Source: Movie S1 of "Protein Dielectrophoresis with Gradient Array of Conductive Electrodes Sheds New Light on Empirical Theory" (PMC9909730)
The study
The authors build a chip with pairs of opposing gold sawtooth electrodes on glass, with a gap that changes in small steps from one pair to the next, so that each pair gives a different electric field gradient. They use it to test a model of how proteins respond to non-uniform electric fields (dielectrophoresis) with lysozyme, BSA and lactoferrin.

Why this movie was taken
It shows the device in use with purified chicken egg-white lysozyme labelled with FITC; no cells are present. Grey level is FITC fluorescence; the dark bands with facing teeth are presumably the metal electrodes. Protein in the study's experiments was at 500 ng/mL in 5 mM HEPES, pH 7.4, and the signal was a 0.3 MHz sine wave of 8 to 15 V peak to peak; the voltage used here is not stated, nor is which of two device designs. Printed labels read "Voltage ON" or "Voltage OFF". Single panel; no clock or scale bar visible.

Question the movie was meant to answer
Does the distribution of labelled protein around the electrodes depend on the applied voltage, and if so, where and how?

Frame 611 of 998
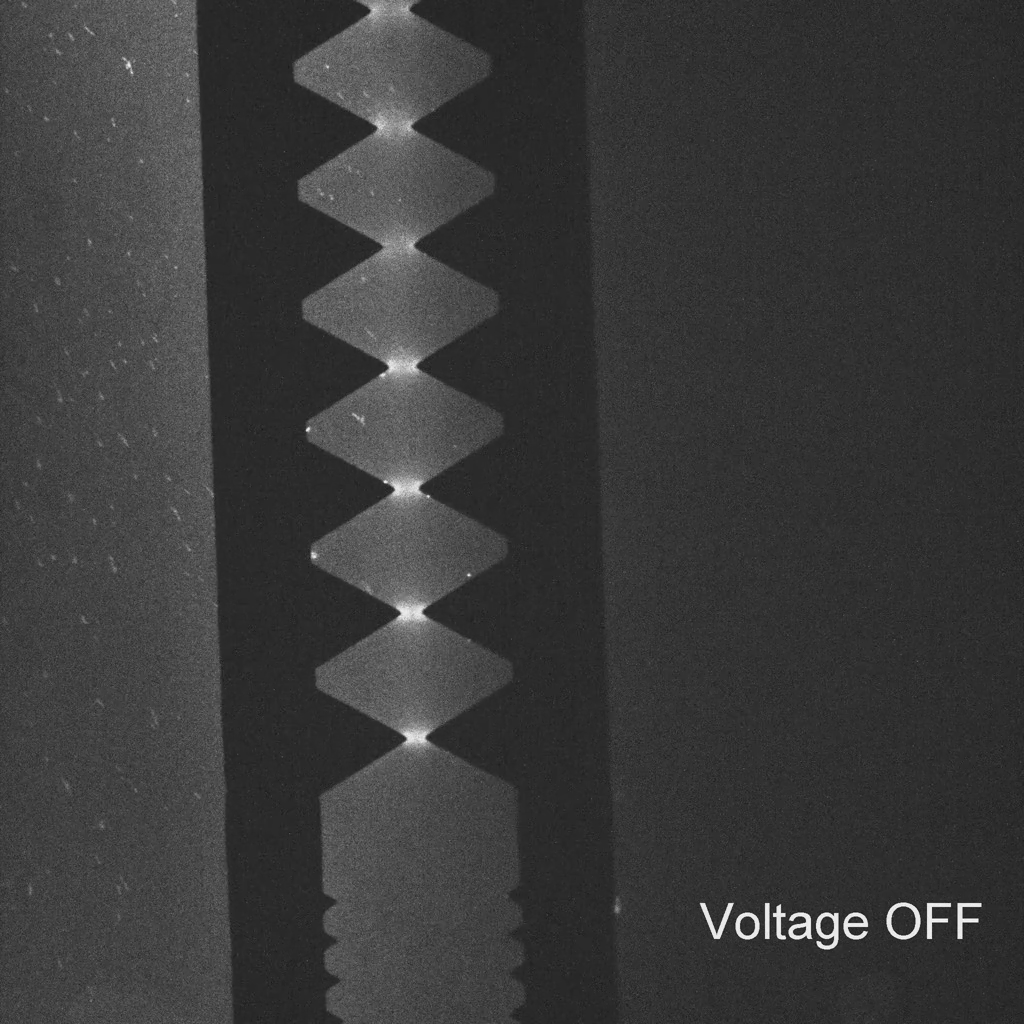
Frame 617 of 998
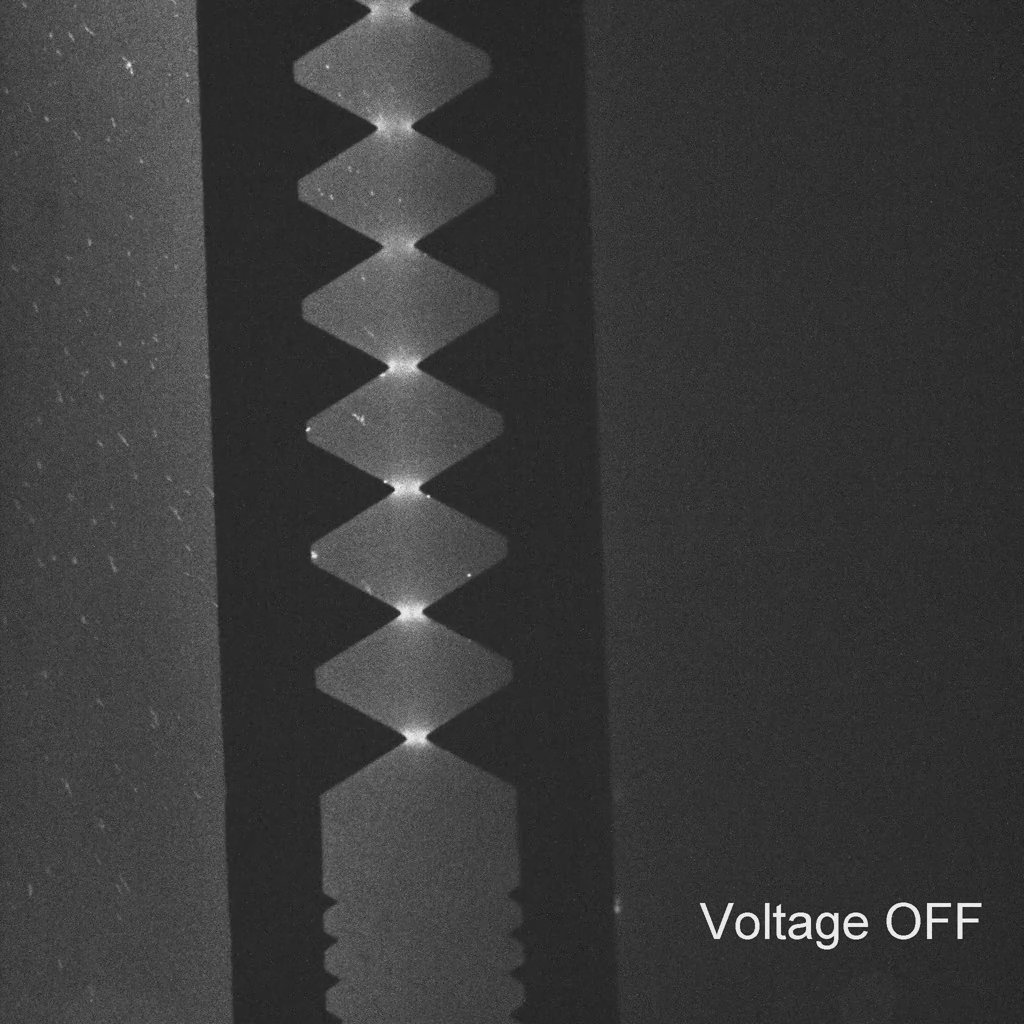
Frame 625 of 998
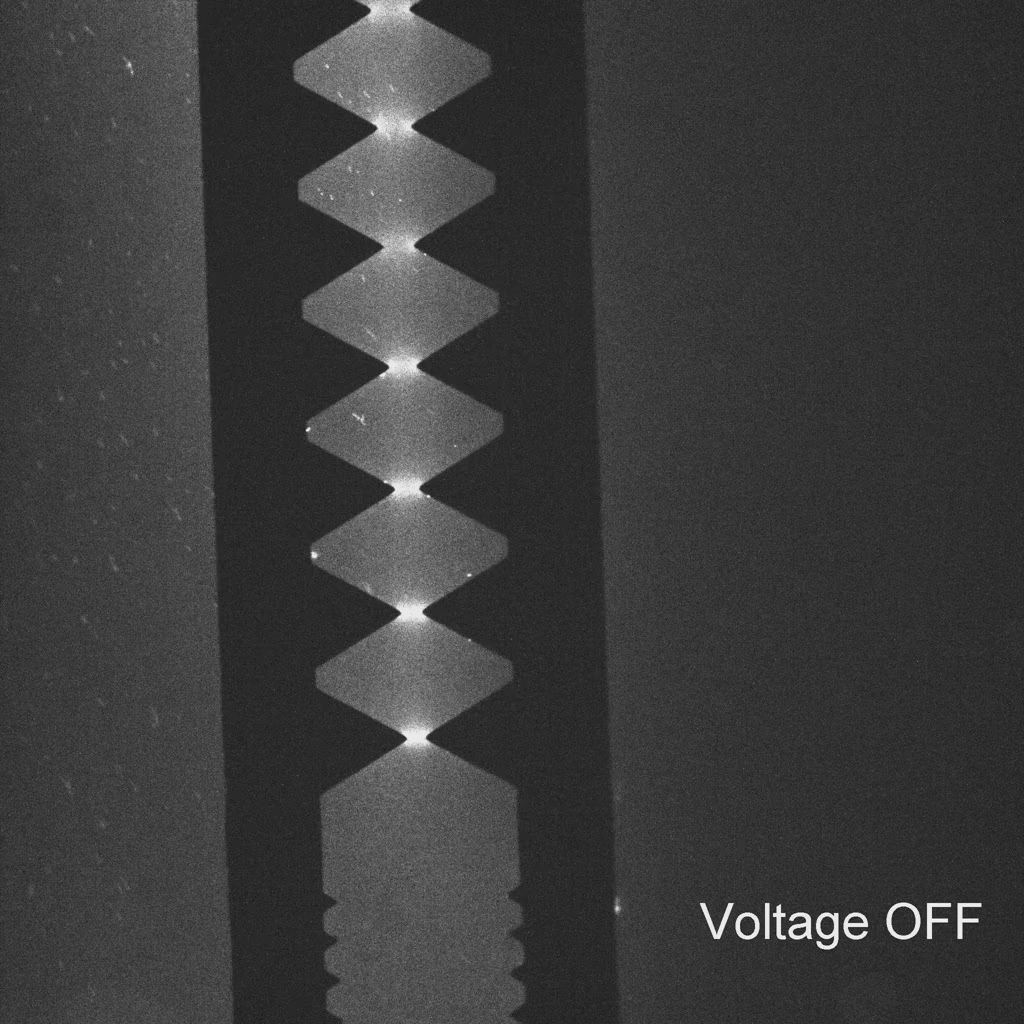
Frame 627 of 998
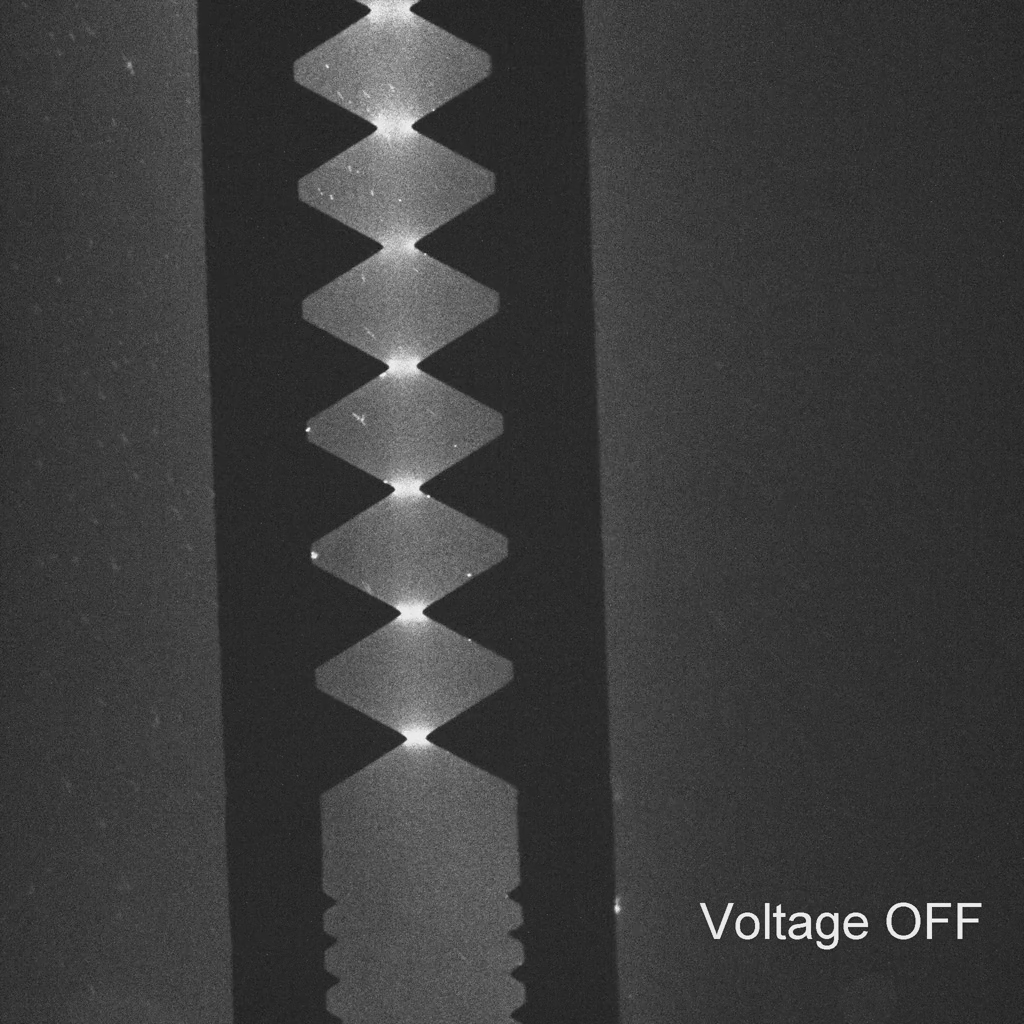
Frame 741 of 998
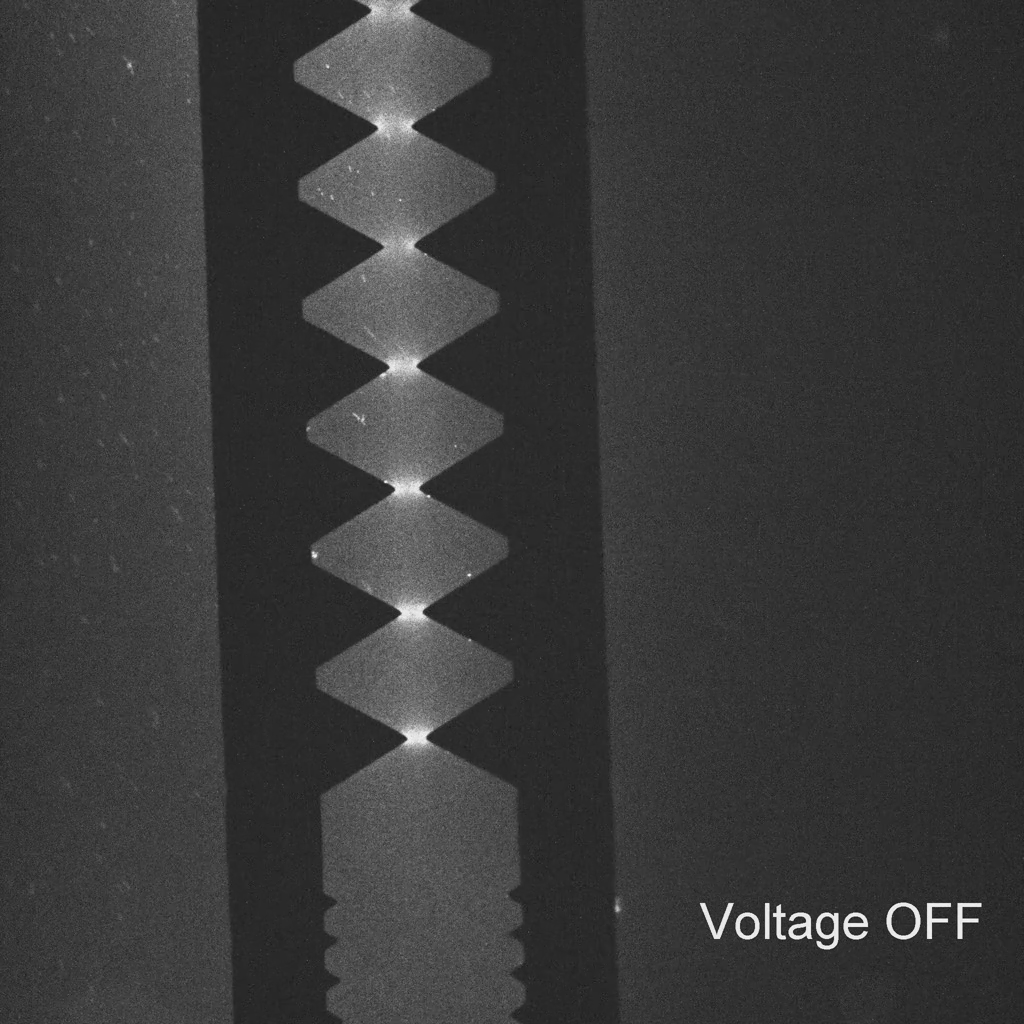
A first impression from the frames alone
Lysozyme enrichment outlives the field by far more frames than it took to build. Seen: cores and softer glow keep their field-on pattern for almost 400 frames labelled 'Voltage OFF', whereas most of the build-up took about 100-150 frames. Most of the later dimming is shared with the tooth-free stretch, where nothing gathered. Established: a freely dissolved protein of about 14 kDa should diffuse out at least as easily as it was collected. Inference: part of the captured lysozyme has changed state, either adsorbed to glass or metal or clustered or gelled by high local concentration, so the tips may act as a field-started deposition site rather than a reversible trap. This matters for the study, because brightness at the tips would then report the history of capture rather than the instantaneous balance of force and diffusion.

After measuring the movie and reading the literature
Captured protein stays put after voltage goes off
In this one recording, fluorescent egg-white lysozyme drawn to electrode tips stays there in the same shape, at roughly 80% of its relative strength, for the whole stretch labelled voltage off, which suggests, but does not prove, that it has stuck to the surface.

What cannot be tested comes first: there is no voltage log, clock, rinse, bleaching-recovery test or repeat cycle, and no second movie. Everything rests on one switch-off in one chip.

The question is whether lysozyme gathered at sawtooth tips leaves when the voltage goes off. Dissolved 14 kDa protein should diffuse away; protein stuck to glass or gold should stay.

The retention is real in the pixels. The label turns OFF at frame 601. The brightest cores are clipped, so I used the unclipped glow beside each gap, divided by the wings of the same diamond because illumination wanders. It rises from 1.07 to 1.99, with onset near frame 35, half-rise at 103, 80% at 203 and 90% at 385, rather slower than the first reader said. In 10 of 10 zones at 5 gaps, at least 74% of the excess is still there at frames 901-960. The glow's decay length stays near 10 pixels. Much of the raw dimming is shared with the tooth-free stretch.

At 601 the mean of ten zones changes by 0.000, with a null spread of 0.008; an injected 5% loss would have given -0.040. One zone of ten, tip 2 upper, does drop by about 6%. A slow relative decline was already under way before 601, slightly faster than afterwards.

The best reading is that most of the protein had become surface-held (about 62%). Lysozyme adsorbs to silica (abstract), and permanent AC-field immobilisation is established for other molecules. But the result cuts both ways: a field-held deposit should include some free protein, so a response this close to zero is also what a mistimed label or a live generator would give (about 25%). A shortened OFF period is unlikely, because stage drift per frame is unchanged. Whether the deposit is adsorbed, clustered or gelled is unknown; a texture test for immobility failed on its own control.

The paper uses the movie only for onset. Its text, supplement and figures neither describe nor plot release (figures 9-11, 32, 34-37). It shows images 'after' DEP without saying whether voltage was on, and allows only that aggregates might adsorb in long runs.

The nearest paper opened (PMC7235070) reports permanent capture of dyes, and cites the opposite, immediate release, for early protein experiments including ribonuclease A. What is left as new is this case: lysozyme on gold and glass. If bound, tip brightness would partly record capture history, a caution for the lysozyme threshold. That consequence is inference and untested, and nothing here concerns BSA or lactoferrin.

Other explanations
1. Field not really off at 601, or label mistimed: about 25%. For: zero response at 601 in the 10-zone mean; ON label precedes visible onset by about 35 frames. Against: build-up had already ended by about frame 450, so a bound pool would also give no step. Not excluded.
2. OFF stretch too short in real time: about 5%. Against: drift is about 1.2 px per 350 frames before and after 601 and dimming keeps a similar pace; indirect only.
3. Large mobile clusters or gel not bound to a surface: about 6%. For: supplement DLS shows a minor 95 nm lysozyme band. Against: smooth, non-spreading glow; authors calculate negligible numbers.
4. Clipping or normalisation artefact: about 1%. Unclipped zones show it and injected losses are recovered.
5. Free protein diffusing slowly: about 1%. No broadening.

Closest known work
PMC7235070 (opened, passages), nearest: small dyes drawn to electrodes by AC fields remain after switch-off and rinsing, called permanent, mechanism left open. Same: field-made deposit outliving the field without chemistry. Differs: dyes, other electrodes, rinse done. Its introduction also gives the contrary result: early protein DEP including 13.7 kDa ribonuclease A diffused away at once when the field stopped.
PMC9599301 (opened, passages): review stating pDEP can permanently immobilise biomolecules, citing irreversible IgG capture. Same kind; other protein and device.
PMC7281080, PMC12114388 (opened, passages): reviews citing dielectrophoretic immobilisation of enzymes and other proteins; no lysozyme retention in returned passages.
PMC8876334 (opened, passages): theory; no retention after electrode capture in returned passages.
PMC4654746 (not opened, abstract): lysozyme adsorption on silica.
Left as new: only the case, FITC-lysozyme at gold sawteeth on glass at 0.3 MHz, and its bearing on this paper's threshold method.

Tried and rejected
Core brightness for retention (clipped). Raw intensity (wandering light). Frozen-texture test (metal control identical). Matched-illumination ON/OFF frames (only 4 matches, -0.021 +/- 0.014). Single-tip before/after windows without light correction (changes from -0.11 to +0.13, three of five down), replaced by the covariate step fit with null and injected controls. Chip identity from geometry: gaps 37 to 21 px in about 3 px steps look nearer the 90-pair design, but tooth proportions do not match exactly, so scale is uncertain.

